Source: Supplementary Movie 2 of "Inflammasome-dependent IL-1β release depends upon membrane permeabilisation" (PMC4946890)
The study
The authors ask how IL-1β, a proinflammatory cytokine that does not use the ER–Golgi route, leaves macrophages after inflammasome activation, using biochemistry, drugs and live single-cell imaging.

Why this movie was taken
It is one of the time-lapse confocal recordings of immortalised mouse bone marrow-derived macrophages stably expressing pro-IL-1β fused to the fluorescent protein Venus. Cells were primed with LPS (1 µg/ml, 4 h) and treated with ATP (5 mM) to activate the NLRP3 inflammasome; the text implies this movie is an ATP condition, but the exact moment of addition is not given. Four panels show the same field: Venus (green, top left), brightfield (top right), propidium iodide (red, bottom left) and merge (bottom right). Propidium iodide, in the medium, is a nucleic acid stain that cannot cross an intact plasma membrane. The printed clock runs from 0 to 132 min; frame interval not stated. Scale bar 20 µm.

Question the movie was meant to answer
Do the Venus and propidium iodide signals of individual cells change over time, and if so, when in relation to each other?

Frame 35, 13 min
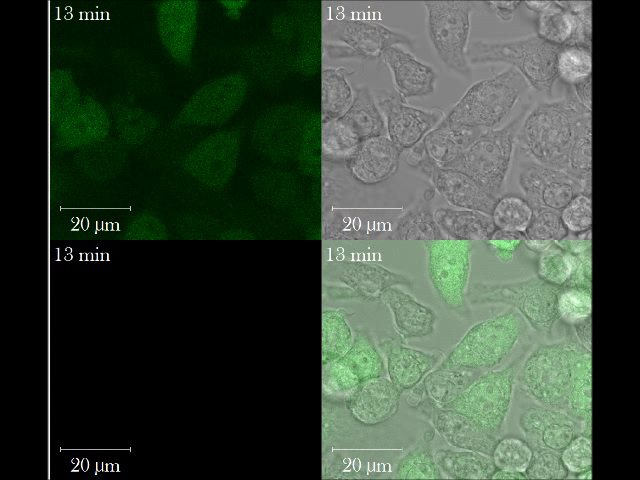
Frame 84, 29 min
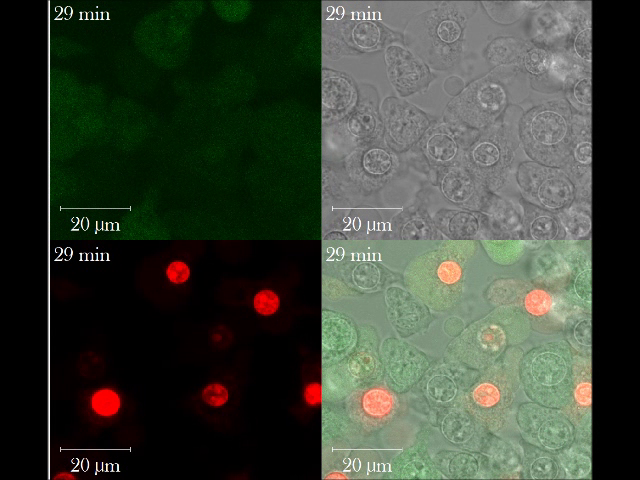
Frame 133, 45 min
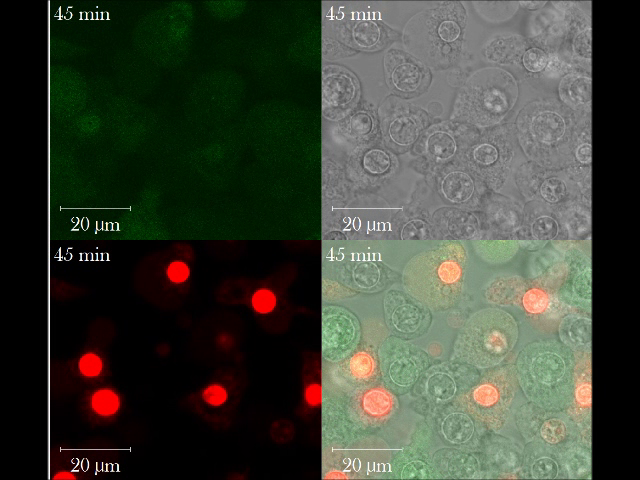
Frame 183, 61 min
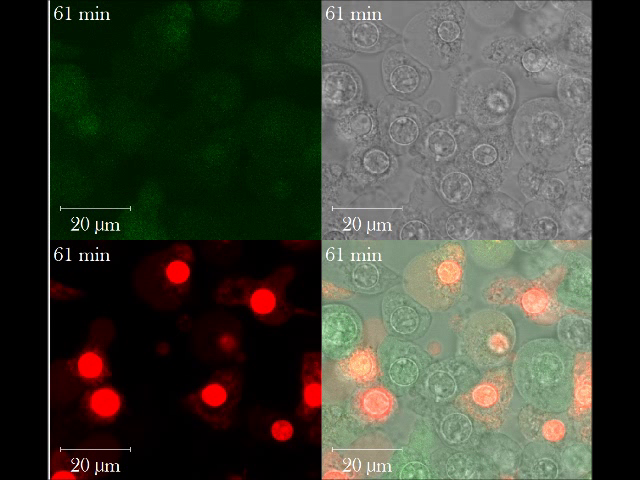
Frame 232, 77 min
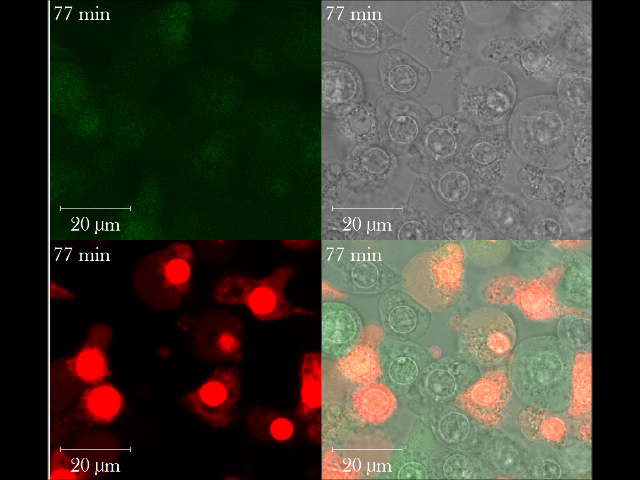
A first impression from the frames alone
A cell loses its Venus yet its nucleus stays nearly unstained by propidium iodide for about an hour. Frames: this cell loses Venus at about 20-22 min along with its neighbours. Its nucleus is still only faintly stained at 24, 45 and 61 min and approaches saturation only around 77 min, while other first-wave nuclei are bright by 24-34 min. Over the same period the nucleus goes from a round body with visible clumps to a compact, refractile, eccentric one inside a clear balloon. Known: the fusion protein is tens of kDa and propidium iodide is well under 1 kDa, so a hole that passes the protein should pass the dye. Inference: either the membrane rupture was brief and largely resealed, or chromatin compaction kept DNA from binding dye. A resealed, emptied cell would be a distinct outcome, and a dye-intensity threshold would score it as a late or non-lytic releaser.

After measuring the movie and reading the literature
Emptied macrophage whose nucleus stains unusually slowly
In one of seven dying macrophages tracked, the fluorescent IL-1β leaves within about two minutes but the nucleus takes nearly an hour to fill with a small DNA dye that fills the other six in about 5–22 minutes; why is not settled, and there is no positive evidence that the membrane resealed.

The cause of this outlier cannot be settled from the movie: no late dextran, second DNA dye or z-stack exists. What is seen is one cell.

During pyroptosis, an inflammatory death in which the plasma membrane becomes permeable, a cell that loses a protein of tens of kilodaltons should also admit propidium iodide (PI), a far smaller dye. In this cell Venus falls from 25 to 11 counts, half by 20.8 min, about a minute after two neighbours and by a similar fraction. Its nucleus then takes 53 min to go from 50 to 240 PI counts; the other six tracked nuclei take about 5–22 min. So 1 of 7 is slow. An eighth, cropped nucleus is intermediate. The target is not saturated while it lags.

Resealing predicts that dye uptake stops. Integrated nuclear PI is indeed flat from about 34 to 45 min, but cytoplasmic PI rises in 7 of 8 sectors around the nucleus, while cell-free patches do not rise comparably. The signal is only a few counts, but it argues for a membrane still leaking. Venus is not retained above other corpses. The final permeabilisation arrives after saturation and tests nothing.

Poorly accessible chromatin would explain a flat nucleus beside a rising cytoplasm, and the refractile clumps are PI-dark. Yet at equal cytoplasmic PI the nucleus is brighter than 5 of 6 cells at the lowest level, dimmer than 3 of 6 and 4 of 6 at middle levels, and dimmer than 5 of 6 at the highest. I therefore no longer lead with it. Cytoplasmic PI also starts lower than in three neighbours, so slow entry is the simplest partial account, at about 45%.

Focus is the strongest technical rival. Three of 12 Movie 1 nuclei are blurred and slow or dim, and the target's PI becomes a diffuse off-centre blob later. Against this, a ring and spot are resolved until about 31 min.

No Venus-bright cell measured in Movie 1 repeats the behaviour (0 of 3). The no-ATP movie shows no PI; Movies 4 and 5 have no PI channel.

The source paper traces four cells matching Movie 1, all with near-coincident Venus loss and PI gain; the text read and all four supplementary figures do not show this cell. The nearest paper, PMC5682879, separates dye and protein fluxes and finds no recovery of integrity under glycine.

Verdict: a real single-cell outlier of a known kind of heterogeneity, cause open, resealing unlikely (about 10%).

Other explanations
1. Optical section / focus (about 25%). For: 3 of 12 Movie 1 nuclei are blurred and slow or dim (edge slope 0.07 against 0.09–0.14); the target's PI turns into a diffuse off-centre blob after about frame 120 and its half-max area grows about 75→357 px. Against: at frames 62–92 a ring and spot are resolved and brightfield shows a sharp nucleus; edge slope 0.19/0.17 is similar to neighbours, but it is centred on the spot, so weak.
2. Condensed chromatin that takes up little PI (about 15%). For: flat nucleus while cytoplasm rises; refractile clumps are PI-dark (brightfield–PI correlation −0.35 and −0.53; six others −0.28 to +0.38). Against: at matched cytoplasmic PI the target nucleus is not consistently dim: it is brighter than 5 of 6 at level 2, dimmer than 3 of 6 at level 5, 4 of 6 at level 8 and 5 of 6 at level 12. Sectors of left2 and lowR may include neighbours' light. Refractility is not a compaction measure.
3. Brief rupture then resealing (about 10%). For: low early cytoplasmic PI, the nuclear plateau, a rounded balloon outline. Against: cytoplasmic PI keeps rising; Venus does not stay above other corpses; the top cell also balloons yet stains fast; macrophages did not regain integrity after 5 h glycine (PMC5682879). The end permeabilisation comes after saturation.
4. Local dye depletion, display scaling, less DNA (about 5%). Neighbouring nuclei in the same frames stain fast; saturation hides final DNA content.

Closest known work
PMC5682879 (opened, passages) is nearest: single pyroptotic mouse macrophages, nucleic-acid dyes enter at size-dependent rates, with charge and DNA binding named as possible factors; cytosolic fluorophore loss is separable from dye entry; no recovery of integrity after 5 h glycine. Same: protein and dye fluxes separate in time. Different: there dye entry comes 4–5 min before protein loss; the passages read describe no emptied cell with about an hour of weak nuclear PI. What is left as new is that one cell.
PMC8748731 (opened, passages): gasdermin pores open and close over seconds to minutes; different readout.
PMC12501301 (opened, passages): PI permeability reversible after nigericin wash-out, by flow cytometry; no single-cell protein loss.
PMC9592600 (abstract opening only): ESCRT-III repair of gasdermin damage in tumour cells.
PMC4946890: source, does not report it in the text read.
A search on chromatin-limited PI staining returned nothing relevant.

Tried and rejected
Inaccessible chromatin as leading cause (my earlier reading): demoted, because matching all six other cells on cytoplasmic PI gave mixed ranks; three-cell matching was also level-dependent and the bottom cell never fitted. Background error: a check subtracted a patch near the top that carries 5–10 counts of glow; patches nearer the target read 0–1.8, so its early near-zero cytoplasmic values were too low and raw values are given instead. Saturation and bleaching: rejected. Trapped Venus: not above other corpses. End-of-movie permeabilisation: uninformative, target saturated. Balloon shape as cause: rejected, the top cell balloons and stains fast. Movie 1 nucleus k: low-threshold crossings are tracker errors.

